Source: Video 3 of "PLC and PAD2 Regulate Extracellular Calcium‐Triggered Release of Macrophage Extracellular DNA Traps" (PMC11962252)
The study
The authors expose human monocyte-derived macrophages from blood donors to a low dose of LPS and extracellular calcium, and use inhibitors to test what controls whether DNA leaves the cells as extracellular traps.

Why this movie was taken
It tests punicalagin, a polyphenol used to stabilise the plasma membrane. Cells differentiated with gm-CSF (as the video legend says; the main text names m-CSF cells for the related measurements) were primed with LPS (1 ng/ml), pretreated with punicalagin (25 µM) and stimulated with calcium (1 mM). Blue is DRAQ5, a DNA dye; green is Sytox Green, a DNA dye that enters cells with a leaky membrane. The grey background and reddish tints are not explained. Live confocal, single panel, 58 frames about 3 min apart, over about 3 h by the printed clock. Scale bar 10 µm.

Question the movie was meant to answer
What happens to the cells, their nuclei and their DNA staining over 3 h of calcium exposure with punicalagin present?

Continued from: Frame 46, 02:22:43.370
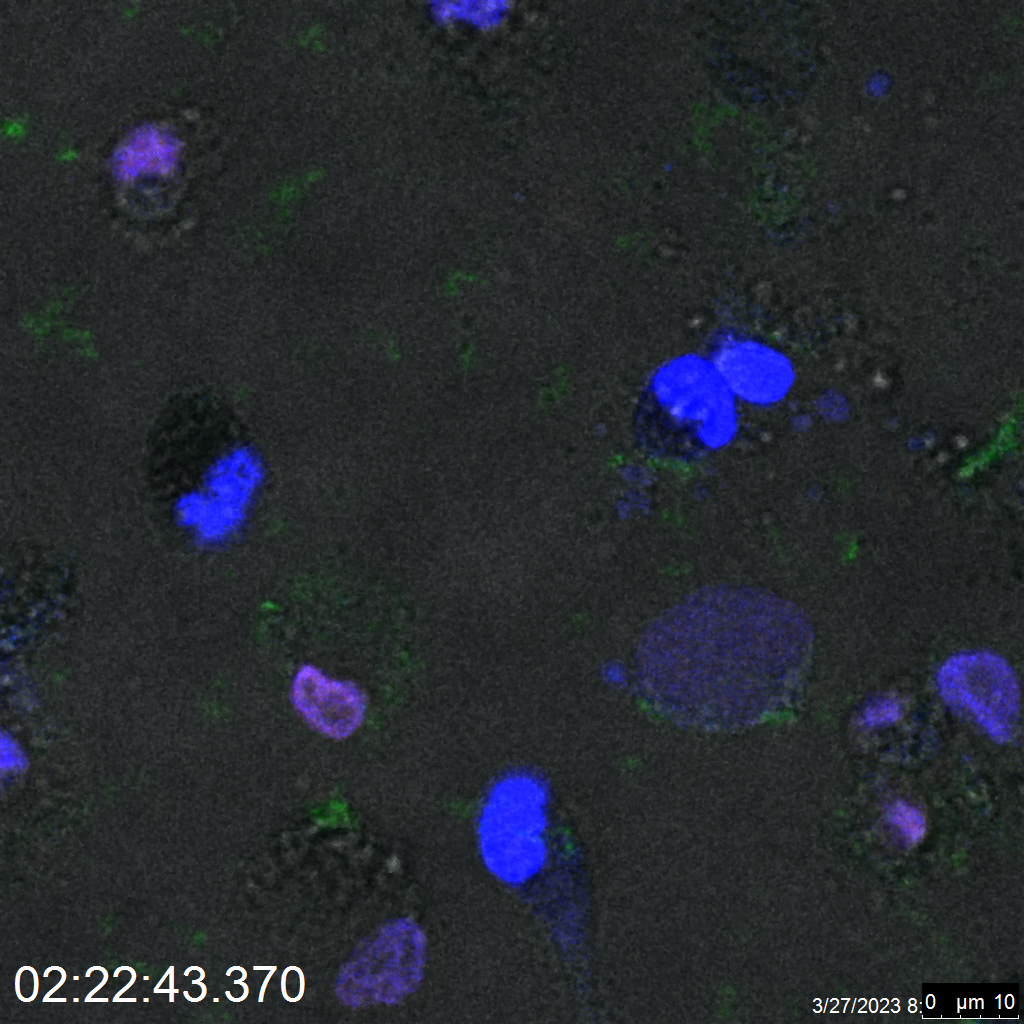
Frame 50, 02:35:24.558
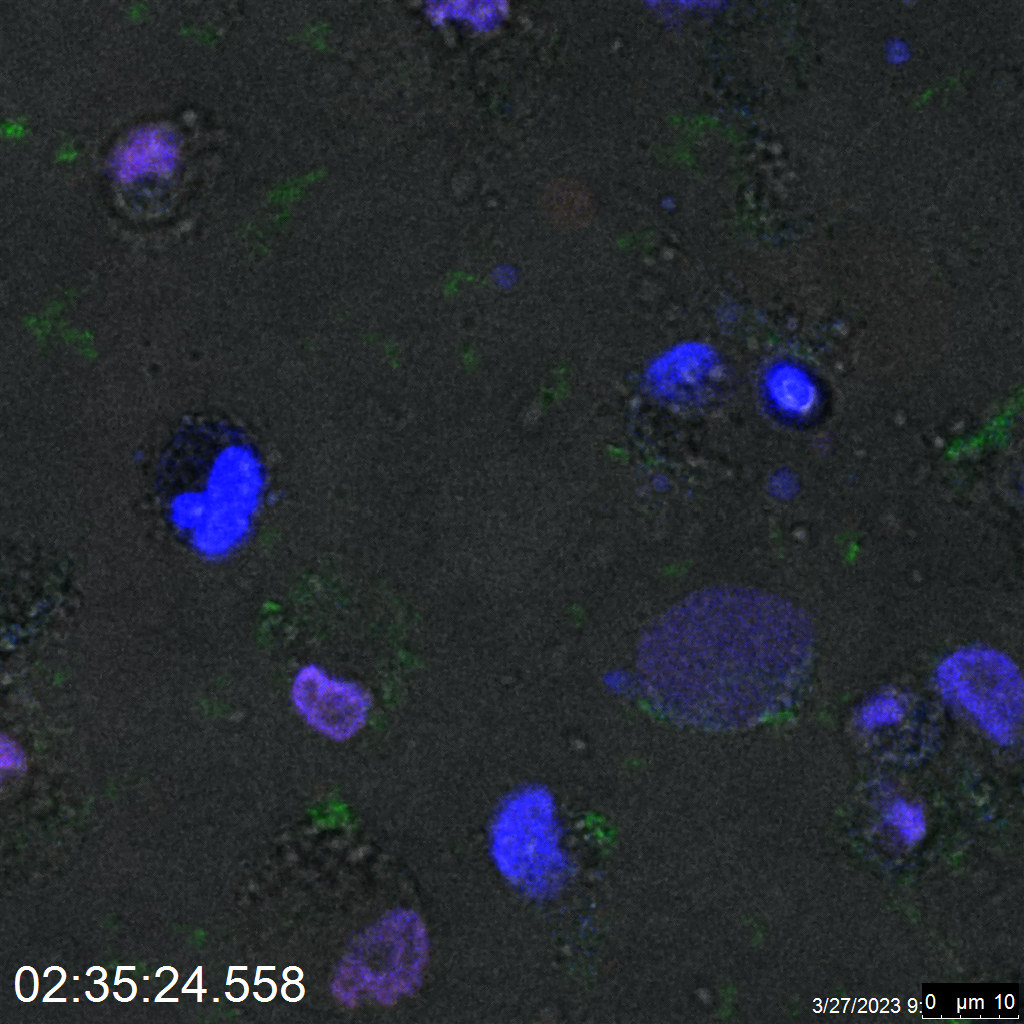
Two macrophages now lose DRAQ5 from their cytoplasm and nuclei, but their DNA stays put. The lower-central cell's tail, strongly stained at 2:25, empties by 2:29, leaving a beaded outline, and its nucleus narrows to a mottled half-moon. The tail was probably failing cytoplasm, perhaps with DRAQ5 bound to RNA. The central cell holds its bright nucleus until 2:32, then within three minutes dims and shrinks beside granular debris. Membrane failure and washout of soluble contents would explain both, although neither gains visible Sytox.

The neighbouring oval nucleus rounds from about 9 to 6-7 µm and separates as a bright body in a dark halo. A nucleus lifting or tilting as its cell detaches would look like this, since it has rounded and spread before; pyknosis is possible. The macrophage left of center loses nuclear mottling as DRAQ5 strengthens and faintly enters its cytoplasm, resembling earlier pre-failure flooding.

The swollen and lower-edge nuclei both gain DRAQ5 by 2:29, then reverse, supporting fluctuating dye supply. The swollen nucleus keeps its edge, and no DNA cloud appears.

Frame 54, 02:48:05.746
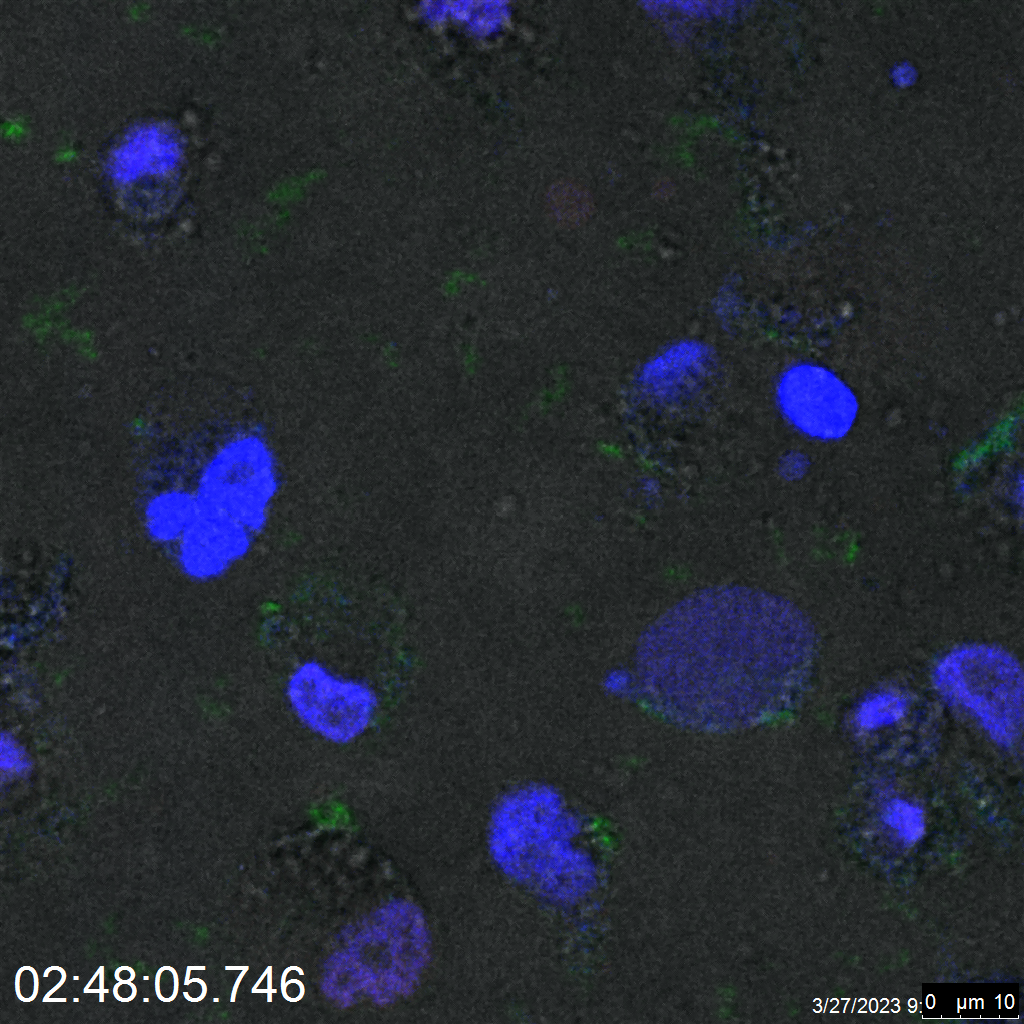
The macrophage left of center now reaches the failing stage. Its cytoplasm floods with DRAQ5 from 2:38 to 2:44, then empties within three minutes as the cell loses its rounded outline, while the three lobes its nucleus has long shown broaden and stay bright. Membrane failure would empty the cytoplasm, and flattening of the collapsing cell would spread the lobes.

Compact chromatin elsewhere takes DRAQ5 back almost in concert, while the loosened DNA of the swollen nucleus stays confined. In the isolated cell, the bright-rimmed shell and the left-edge nucleus, the unassigned signal drops by half or more between 2:38 and 2:41 and stays low to 2:48; the lower-edge and swollen nuclei shift the same way more weakly. So broad a reversal supports changing dye access or supply rather than repair. The swollen nucleus keeps its edge at about 18 µm, with no DNA cloud.

The bright oval nucleus spreads from 6-7 to about 9 µm by 2:41 and stays smooth, so it had probably tilted or rounded. The central nucleus stays dim, strengthening the case for failure there. The lower-central half-moon broadens gradually, through chromatin loosening or unfolding. At the top edge a diffuse DRAQ5 body with a trace of the unassigned signal grows to about 12 µm across, perhaps another swelling nucleus or one drifting into view.

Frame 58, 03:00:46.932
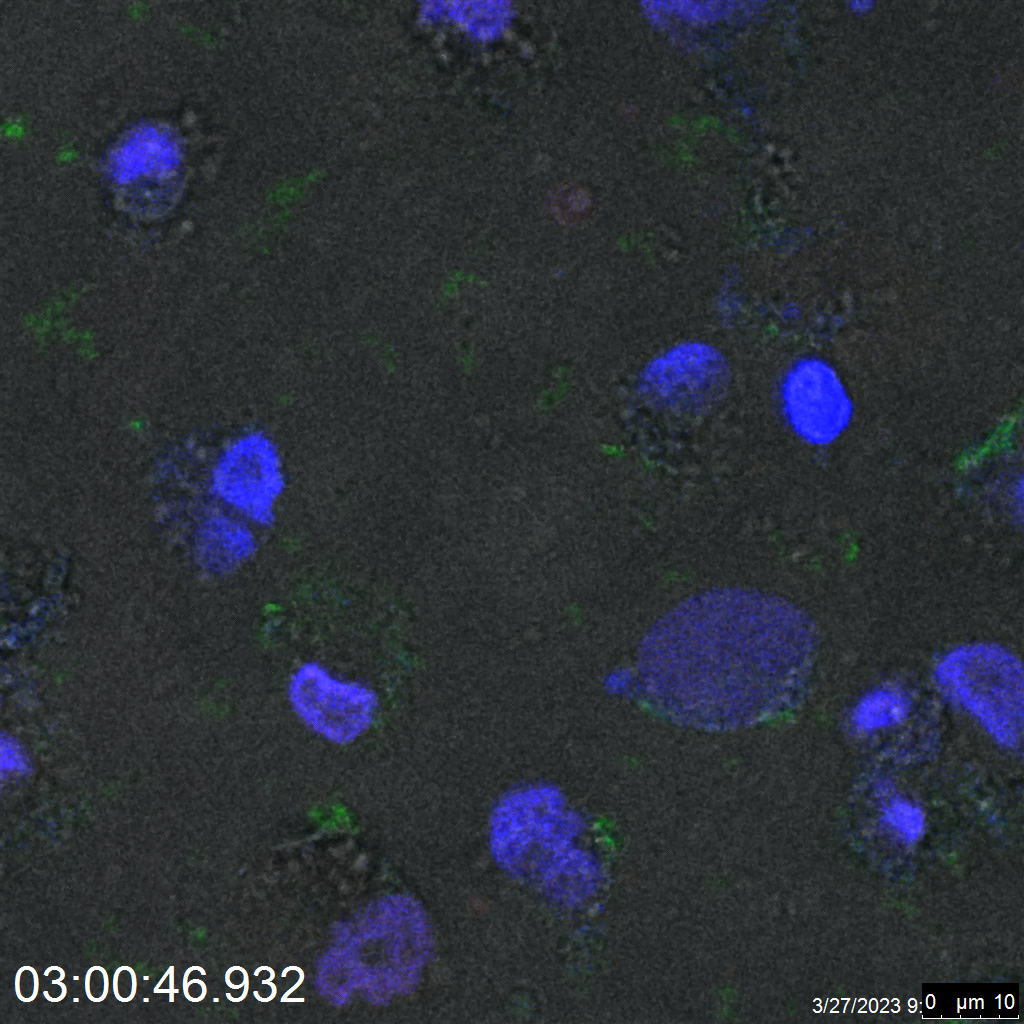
The macrophage left of center loses DRAQ5 from its nucleus lobe by lobe. The small side lobe dims to a faint patch by 2:51, as a thin dark cleft separates the other two. Both stay bright until 2:54, then the lower one fades within three minutes while the upper shrinks slightly and shows a paler center. Following the emptying of the cytoplasm, this loss fits a failed cell whose compartments give up dye in turn. Separate envelopes would explain the staggered timing, with each losing its barrier or chromatin-bound dye; movement out of focus is possible. Some of the lobes could also be separate nuclei, in one cell or in two adjoining ones. No Sytox signal enters them.

Elsewhere little changes. The bright oval nucleus only tilts, and dye exchange in the dead-looking nuclei merely flickers. The diffuse DRAQ5 body at the top edge, about 13 µm across, barely grows further. The swollen nucleus keeps its edge at about 18 µm. After three hours many macrophages look injured or dead, yet no DNA cloud has spread, consistent with punicalagin favoring DNA retention, though this movie holds no untreated cells and cannot prove its role.

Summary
In these LPS-primed human macrophages, injury spreads cell by cell after calcium is added, and their DNA largely stays in place. Calcium overload probably drives this, but calcium was not imaged. At the start, DRAQ5 marks mottled, confined nuclei. By 25 minutes five cells have brighter, smoother or folded nuclei that have not shrunk; others follow at about 63, 70 and 92 minutes, at 1:47 and after two hours. Affected cells often flood with DRAQ5, then lose much of it within minutes as the cytoplasm becomes granular; contraction comes with this loss, which probably reflects membrane failure. Most dead-looking nuclei stay compact. One differs: between 1:35 and 1:47 it swells from about 12 to 18 µm while losing dye, then keeps a smooth edge to 3:00, suggesting loosened chromatin that is still contained. From about 41 minutes, an unassigned signal replaces DRAQ5 in failing nuclei, but this largely reverses by 2:48, so it does not mark a fixed stage of death. Some macrophages crawl meanwhile. A few nuclei vanish from view, one after dispersing into a diffuse body at 2:19, possibly through rupture, but no spreading DNA cloud appears.

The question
The movie answers it partly. Over three hours many macrophages granulate and apparently die, their nuclei fill with DRAQ5, collapse or swell, and visible DNA mostly remains within nuclear outlines. The frames at 47 minutes, 1:35, 2:16 and 3:00 show this, with the swollen nucleus the strongest example of loosened DNA without release. Sytox Green never fills a nucleus; the pre-existing patches are not new traps. The paper's companion movie, by its content the one without punicalagin, looks very different: from about 1:40 nuclei lose DRAQ5 and fill with Sytox, about thirty bodies by 2:35, many of them pale, broad and blurred at the edge, some about 15 µm wide. This supports punicalagin limiting DNA exposure. Yet the two movies carry different dates and look different, and each is one field, so it is not a strict test. Punicalagin blocked membrane permeabilization in other macrophages [PMC4946890]. Here the dying nuclei do become accessible to something: the unassigned signal behaves much as Sytox does in the companion, replacing DRAQ5 after flooding, but it carries no separate Sytox component. Membrane integrity therefore cannot be judged firmly, and absent Sytox is not proof of sealed cells. Thin, dim or out-of-focus DNA could be missed.

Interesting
1. One nucleus swells within a smooth boundary while most stay compact under the same treatment; a diffuse body at the top edge may be a second. In neutrophils, swelling chromatin tears the nuclear envelope and is briefly held by the plasma membrane [PMC6138659], so a stabilized plasma membrane could be what holds it here. I am confident of the swelling, less so of its cause. Calcium imaging followed by staining for citrullinated histones and lamin in the same cells, with a plasma-membrane marker and a PAD4 inhibitor, would test this.

2. DRAQ5 and the unassigned signal exchange reversibly, almost in concert by 2:48. This probably reflects dye competition or supply in permeable cells; repair is unlikely. The reversal is clear, its cause is not. Single-dye controls, separate channels and a membrane-impermeant dextran would resolve it, and would show whether the unassigned signal is a misassigned membrane-impermeant stain.

3. DRAQ5 flooding of nucleus and cytoplasm repeatedly precedes sudden loss, as at 70, 92 and 107 minutes, at 2:10 and at 2:44. Easier dye entry or failing dye export before the membrane gives way would explain it. The sequence recurs, but some flooded cells did not collapse promptly, so it predicts failure imperfectly. A second live-cell DNA dye with a calcium sensor and a voltage or membrane-tension probe would show what fails first.

